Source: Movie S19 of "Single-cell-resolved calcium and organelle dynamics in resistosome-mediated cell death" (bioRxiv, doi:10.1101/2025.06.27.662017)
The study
The authors use a copper-inducible system in Nicotiana benthamiana leaves to switch on a pathogen effector (AVRblb2), which is recognised by the sensor Rpi-blb2 and activates the helper immune receptor NRC4, a trigger of hypersensitive cell death. They film calcium, organelles, cytoskeleton and membranes in single leaf epidermal cells.

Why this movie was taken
It is part of the set on the tonoplast (vacuole membrane), including transvacuolar strands, the strands that cross the vacuole. Leaves transiently express Rpi-blb2, copper-inducible AVRblb2, the copper-responsive activator CUP2-p65, NRC4-GFP and AtTPK1-mOrange2; copper was applied two days later. Left panel: TPK1-mOrange2, tonoplast (magenta). Middle: NRC4-GFP (yellow) with plastids (cyan; autofluorescence elsewhere in the paper). Right: merge. It is a reconstructed 3D confocal time-lapse, apparently shown as projections. The clock runs from -00:09:03 to 00:22:19 (read as h:min:s), about 36 s per frame on average; zero is set by an event in the NRC4-GFP channel, not by copper addition. Scale bar 20 µm.

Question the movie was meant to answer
Do the tonoplast and the strands crossing the vacuole change in shape or continuity after NRC4 is activated, and if so how and when relative to the NRC4-GFP signal?

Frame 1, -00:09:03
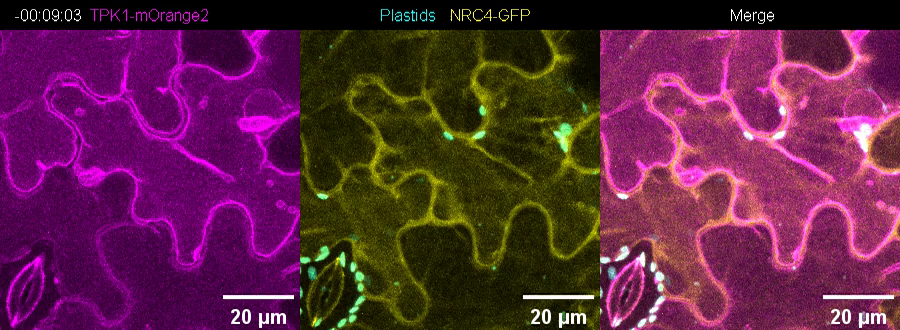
Leaf epidermal pavement cells, interlocked by their lobes beside a stoma, are still organised as living cells. In each, a large central vacuole presses the cytoplasm into a thin layer against the wall. The tonoplast holds back vacuolar acid and hydrolases and helps maintain turgor; TPK1, a vacuolar potassium channel, marks it here. Where neighbours meet, TPK1 forms paired lines, one tonoplast per cell, with the wall and both thin cytoplasms between them.

Transvacuolar strands are cytoplasmic tunnels sheathed in tonoplast, normally supported by actin and used for streaming and for positioning the nucleus and organelles. One long, straight strand enters the central cell from a lobe, carrying both TPK1 and NRC4-GFP. Finer NRC4-GFP strands converge on a plastid cluster near another wall, possibly close to a nucleus. Compact, folded TPK1 patches are probably local tonoplast folds or bulbs.

Copper has been applied so that AVRblb2 is made and sensed by Rpi-blb2, which activates NRC4. In other work, activated NRC4 forms a resistosome that acts at the plasma membrane and drives calcium influx. Nine minutes before time zero, NRC4-GFP is still smooth along the cell periphery without obvious puncta, and the tonoplast looks continuous. This is the baseline for judging later strand loss or vacuole rupture.

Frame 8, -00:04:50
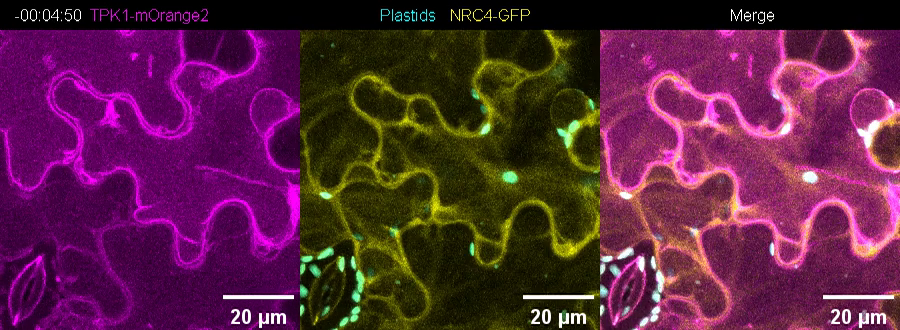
The cells are still streaming and remodelling their vacuoles, so this is active cytoplasm and not yet collapse. The long strand stays anchored at the lobe for more than two minutes, while finer strands beside it link up and vanish. A plastid then appears at its base and, if it is the same one, travels about 16 µm into the cell in roughly 36 s before shifting about 5 µm back. That speed and reversal fit transport by myosin on actin, or being carried by streaming, rather than diffusion.

By -00:04:50 TPK1 no longer traces the strand from the lobe; only a thin line remains farther in, while diffuse NRC4-GFP extends through the middle of the cell. The strand has probably slid, broadened or left the imaged depth. The folded TPK1 sheet by the plastid cluster has also gone, leaving a smooth TPK1 ring about 11 µm across with a thin NRC4-GFP outline: a large tonoplast bulb, or tonoplast draped over a nucleus. New folds appear at other lobes, so membrane is turning over more than being lost.

Peripheral tonoplast remains continuous and NRC4-GFP shows no clear puncta, so this remodelling cannot yet be attributed to resistosome activity.

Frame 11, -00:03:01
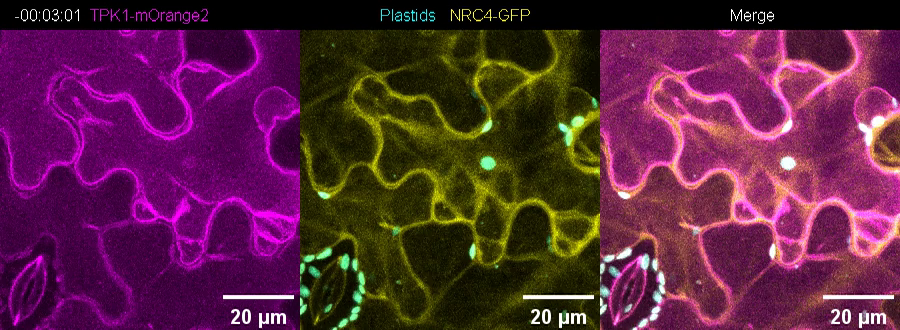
The central cell is rebuilding its transvacuolar network, losing strands in one place and forming them in another while its vacuole stays intact. The remaining thin TPK1 line in the cell interior shrinks to a short piece beside the plastid, then disappears by -00:03:38. Over the next half minute or so, tonoplast folds and branching strands appear along the lower lobes. By -00:03:01 they bridge neighbouring lobes and partition the vacuole there. NRC4-GFP fills many of these bridges, with TPK1 along parts of them, as expected for cytoplasm sheathed in tonoplast. Actin probably pulls and bundles them, though it is not labelled.

The plastid now drifts steadily, about 7 µm in 109 s, much slower than its earlier jump, so its motion alone cannot show whether streaming is slowing.

Neighbouring cells also form strands, so this is not unique to one cell. NRC4-GFP still lacks clear puncta and peripheral tonoplast is continuous. Early signalling could be contributing, but ordinary vacuole remodelling explains this equally well.

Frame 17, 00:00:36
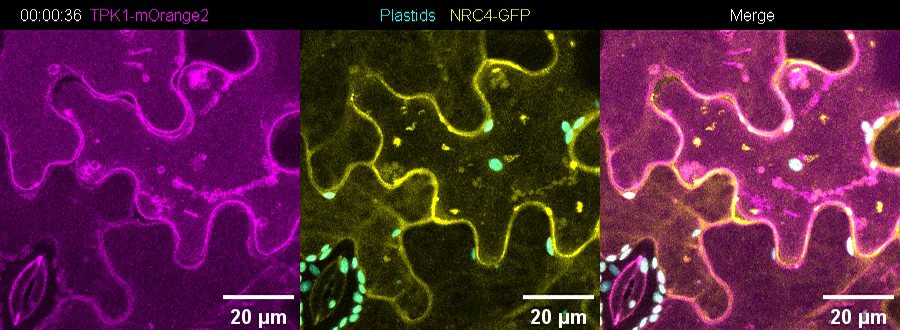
The central cell's cytoplasm stops remodelling its vacuole, and its transvacuolar strands break down as NRC4 builds up at the cell periphery, just before it clusters. The interior plastid slows from about 2.4 µm per frame to almost nothing between -00:02:25 and -00:01:13. Strands stiffen and thin over the same time, and by -00:00:37 their TPK1 has become beads and short fragments. Streaming has probably stalled and actin support failed, letting tonoplast tubes pearl, perhaps after calcium influx, but neither actin nor calcium is imaged.

Peripheral NRC4-GFP rises gradually, by about 15 to 40% depending on the wall from -00:03:01 to its peak near time zero. First puncta appear around -00:00:01 and are numerous by 00:00:36. Most do not coincide with TPK1 fragments, so they are probably at the plasma membrane, where activated NRC4 is known to cluster (PMC11540030). Beading thus precedes visible puncta by about half a minute, but not NRC4's gathering at the periphery.

The tonoplast also draws back from the cell's lobe tips: from about -00:01:13 in the lobe set into the cell above, and just before zero in the one set into the cell below. NRC4-GFP cytoplasm fills these gaps at first. The round TPK1 body by the plastid cluster fades from view by -00:00:01. Tonoplast remains traceable, so rupture is not shown.

The neighbour beside the stoma has no clear puncta, but its diffuse NRC4-GFP strands nearest the central cell also stop shifting from about -00:01:13.

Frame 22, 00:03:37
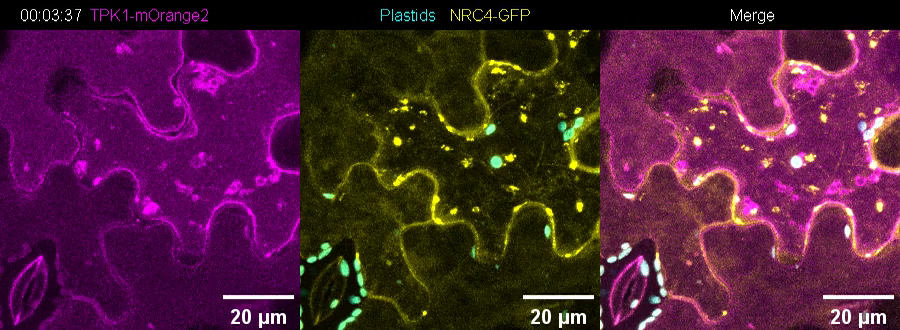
The central cell has passed from strand failure into fragment clean-up: its last transvacuolar strand breaks into separate pieces, and NRC4 keeps clustering. The beaded TPK1 strand is still traceable at 00:01:12 but is isolated clumps by 00:01:48. Fragments then round up or condense into compact masses near lobes and change slowly, as tonoplast without actin or streaming to hold it stretched would probably do.

NRC4-GFP puncta brighten while barely moving. Diffuse NRC4-GFP inside this cell falls by about a quarter or more between the minute before zero and 00:01:48, then levels off, while the cell above shows no such drop; the smooth peripheral signal fades too. This fits recruitment of a soluble pool into anchored clusters rather than bleaching. Thin, straight NRC4-GFP filaments become visible from about 00:03:00. The interior plastid stays put.

At the lobe tip set into the cell below, the central cell's tonoplast has retreated to about 4 µm from its neighbour's, so tonoplast is locally leaving the cortex while still continuous. At the lobe set into the cell above, both cells' lines fade as a dark gap opens, so the surface there may also be sinking out of the imaged depth; rupture is not shown.

The neighbour above has TPK1 rods and rounded bodies too, but one body travels about 10 µm down its lobe, so these are probably mobile bulbs of living cytoplasm. The neighbour beside the stoma shows a first few spots by 00:03:37.

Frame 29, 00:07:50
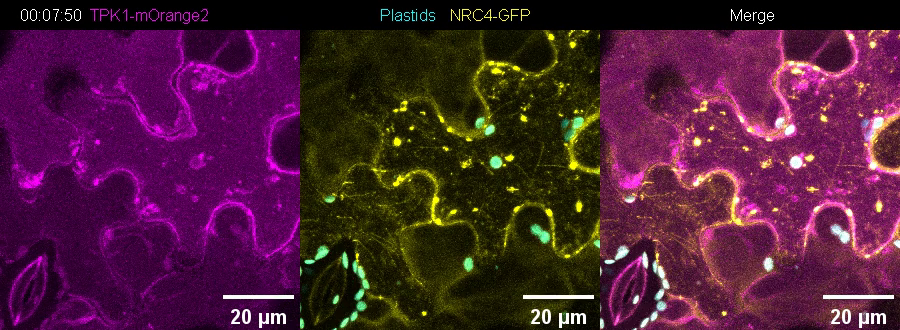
The cells are now out of step. In the central cell, fragment clean-up continues: TPK1 bodies shrink or fade, with no new strands forming, while NRC4-GFP clusters and the interior plastid barely move. Fine NRC4-GFP specks and thin, straight filaments become clearer between the clusters.

The neighbour beside the stoma follows. Its NRC4-GFP, already almost stationary, is mostly diffuse until about 00:05:25, then resolves into fine filaments and small spots by 00:06:38. The filaments lack matching TPK1, so they are unlikely to be transvacuolar strands, and once formed they hold position, unlike strands in streaming cytoplasm. They resemble the filaments forming among clusters in the central cell, so they are probably assemblies of activated NRC4. Whether these lie along cortical cytoskeleton, ER or plasma membrane is not labelled.

The cell below appears to lag, keeping diffuse NRC4-GFP. Plastids enter its arched lobe and shift inward, and TPK1 folds form in its other lobe, so its cytoplasm is probably still motile. Tonoplast also folds and gathers in the cell above and beside the central cell's other lobes.

Peripheral TPK1 largely persists in the central cell, apart from the dark gap at the lobe set into the cell above, about 9 µm across. Strand loss and NRC4 clustering thus precede any visible vacuole rupture by at least seven minutes.

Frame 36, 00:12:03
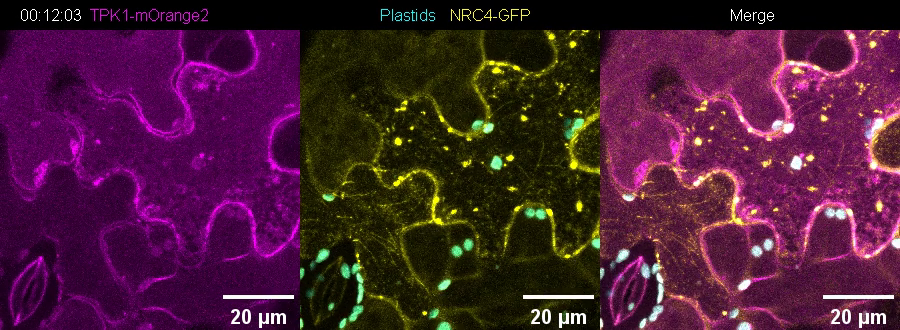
The cell below is still rebuilding its vacuole while the central cell stays arrested, which makes it a useful internal comparison. In its arched lobe, two plastids travel about 5 µm to the tip by about 00:10:15, then barely move. Another pair appears in the adjacent lobe by 00:09:02, follows the wall and swings inward. One TPK1 strand closes the base of that adjacent lobe by about 00:08:26, another crosses the base of the arched lobe from about 00:09:39, and a partition forms beside the plastid pair by 00:11:27. New tonoplast-lined cytoplasmic bridges and moving plastids imply working transport, probably on actin.

In the central cell, NRC4-GFP clusters and fine filaments hold position, and no strand network returns. Its TPK1 signal becomes mottled beside the arched lobe from about 00:10:51. The tonoplast there may be wrinkling, vesiculating or pulling unevenly from the cortex; the image cannot separate these. The interior plastid stays in place but turns from round to angular by 00:11:27, while plastids in the cell below stay smooth and rounded, so the arrested cell's organelles may be changing too. Peripheral tonoplast remains largely traceable, so rupture is still not shown.

The neighbour beside the stoma keeps its filamentous NRC4-GFP mesh in place.

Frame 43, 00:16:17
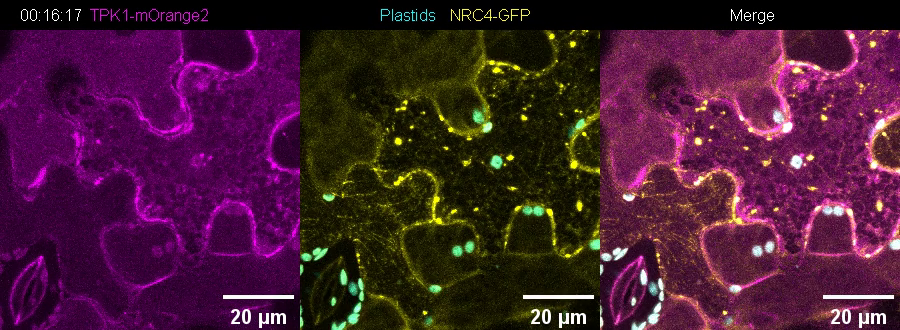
The central cell's inner membranes reorganise across the whole cell. TPK1 mottling, earlier confined beside the arched lobe, reaches the middle and far side of the cell by about 00:12:40 and keeps coarsening, forming a hazy mesh around small, rounded dark gaps with fainter matching gaps in NRC4-GFP. The cell above and the cell below stay as smooth as before in the same images, so noise or bleaching alone is unlikely. The cytoplasm may be vacuolating, or the cortical tonoplast vesiculating or lifting away around swollen organelles. The interior plastid, still fixed, develops a dark centre by 00:13:52 that plastids in the cell below lack, a hint that its internal organisation is failing. NRC4-GFP clusters stay fixed and no strands return. Peripheral tonoplast is still largely traceable, though ragged beside the gap at the lobe set into the cell above, so rupture is still not shown.

Adjacent cells still remodel. In the cell below, the partition beside the plastid pair shifts away and fades, while the strand across the arched lobe persists. In the cell above, a plastid moves inward from the lobe tip and an NRC4-GFP bridge crosses that lobe by 00:16:17. Their cytoplasm is probably still motile. The neighbour beside the stoma keeps its filamentous mesh in place.

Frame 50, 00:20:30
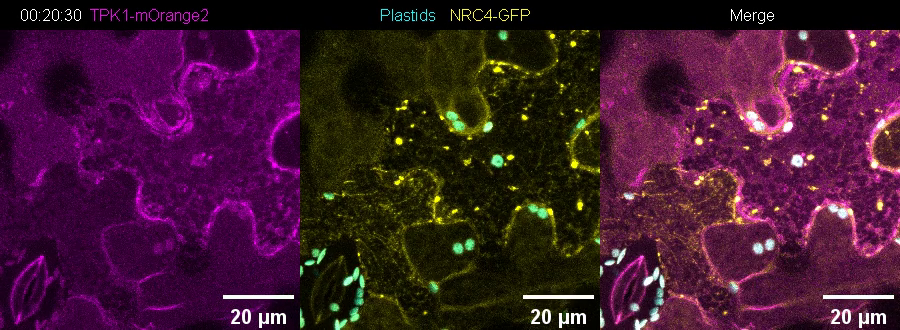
The cells above and below keep streaming and remodelling their vacuoles, while the central cell does not recover. In the cell above, a second plastid enters the lobe along its wall at 00:16:53; the pair crosses the lobe and settles together on its other flank by 00:20:30. A TPK1 fold grows beside them into a loop, with an NRC4-GFP strand running back into the cell body. In the cell below, the strand across the arched lobe disappears by 00:17:29, while the strand at the adjacent lobe's base lengthens into the cell, then shifts and branches from 00:18:41. This balanced loss and gain fits living, probably actin-driven cytoplasm.

The central cell's mottling coarsens, but its NRC4-GFP clusters, filaments and plastid hold position. Its lobe tips are lost from view: the dark gap at the lobe set into the cell above widens from roughly 10 to 14 µm, and a second, about 7 µm across, opens at the lobe set into the cell below. Soft edges and loss of both markers suggest that the surface is sinking out of the imaged depth, perhaps through lost turgor. Nearby peripheral TPK1 fades, so rupture remains unproven.

The neighbour beside the stoma keeps its NRC4-GFP mesh in place, though it is now more spotted and broken.

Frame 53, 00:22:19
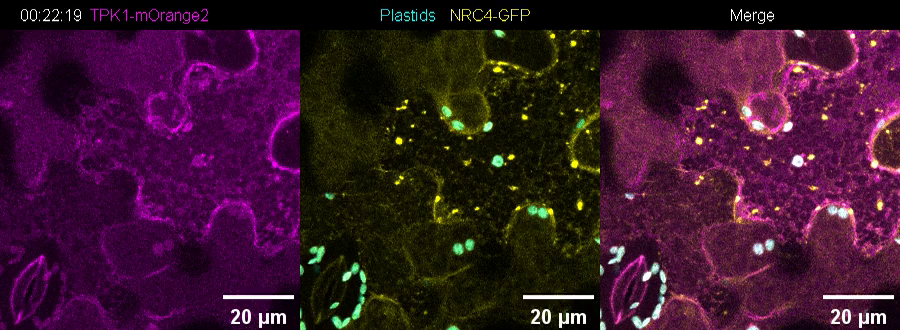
The central cell remains arrested to the end of the movie. Its NRC4-GFP clusters and interior plastid hold position, TPK1 stays coarsely mottled, and no strand network returns. The dark gaps at its two lobe tips widen further, to about 16 and 10 µm. In contrast, the cell above keeps reshaping its vacuole: a TPK1 fold extends across the lobe's neck from 00:21:06 and nearly closes into a ring by 00:21:42, while its paired plastids separate slightly, consistent with retained motility.

The neighbour beside the stoma loses its NRC4-GFP mesh between 00:20:30 and 00:21:42, leaving mostly diffuse signal without many new large clusters, and a lobe of this cell also darkens. Nearby tonoplast and a plastid fade too, while the guard-cell chloroplasts come into a clearer row, so this tissue may have shifted in depth; filament disassembly is not established.

Overall, the central cell loses its transvacuolar strands while NRC4 gathers at its periphery and just before visible clustering, its tonoplast pulls back from lobe tips, and it later develops widespread membrane mottling. Peripheral tonoplast, though dim and ragged in places, remains partly traceable, so the recording shows early loss of vacuolar architecture but no definite rupture.

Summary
Living pavement cells use transvacuolar strands, which are cytoplasmic tunnels sheathed in tonoplast, for transport across the vacuole. Until about -00:01:49 the central cell remodels these strands and moves a plastid. The plastid then stops, the strands stiffen, and by -00:00:37 their TPK1 is beaded. Over the same minutes NRC4-GFP builds up by 15 to 40% along the periphery, peaking near zero; first puncta appear then and many by 00:00:36, while the cell's diffuse NRC4-GFP falls. Tonoplast draws back from two lobe tips from about -00:01:13. The last strand is in pieces by 00:01:48; fragments round up and fade, no network returns, and NRC4 clusters barely move. TPK1 mottling starts near 00:10:51, spans the cell by about 00:12:40 and coarsens. Peripheral tonoplast becomes patchy but stays partly traceable at 00:22:19. Cells above and below keep moving plastids and forming strands. In other work, activated NRC4 forms a calcium channel and plasma-membrane puncta (PMC11540030); calcium and actin loss could link activation to strand failure here, but neither is imaged.

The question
Yes, both shape and continuity change; the movie answers partly. Strands are continuous and remodelling at -00:03:01, beaded by -00:00:37 and fragmented by 00:01:48. Breakdown begins about half a minute to a minute before the first puncta, but during, not before, the rise of NRC4-GFP at the periphery, and finishes within two minutes after them. Peripheral tonoplast stays continuous but retreats about 4 µm from its neighbour's at a lobe tip by 00:01:12. Fragments, immobile clusters and no strands are clear at 00:07:50, with coarse mottling at 00:16:17 and 00:22:19. Peripheral tonoplast outlasts the strands; definite rupture is not shown, though faded stretches and lobe tips lost from view could hide small breaks. Puncta mark visible clustering, not the first activation, and one cell without an inactive control cannot establish that NRC4 caused the loss.

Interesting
1. The plastid stops and strands bead before puncta are visible. Actin support may fail first, leaving tonoplast tubes to pearl: in a companion LifeAct recording actin bundles are mostly gone about when puncta form, and actin disruption dismantles strands in other plant cells (PMC4411111). The order is fairly sure, the mechanism a guess. Image Lifeact and a calcium sensor with TPK1, compare latrunculin treatment, and use the NRC4 L9E mutant, which is impaired in cell death (PMC6944444).

2. In the neighbour beside the stoma, strands stop shifting near time zero, then NRC4-GFP resolves into fine filaments from about 00:05:25 that hold position until about 00:20:30, without matching TPK1. Similar filaments form in the central cell and companion recordings, so they are probably assemblies of activated NRC4. What they lie on is unknown, and their late loss may be a depth shift. Co-image ER, microtubule and plasma-membrane markers.

3. The central cell mottles around rounded dark gaps, and its plastid gains a dark centre, while cells above and below remain smooth and motile. This may be swollen organelles or vesiculating tonoplast, and asynchrony may reflect uneven transgene expression. I am fairly sure the mottling is real. Test with ER, mitochondrial and cytosolic markers, a vacuolar lumen dye, and per-cell effector reporters.

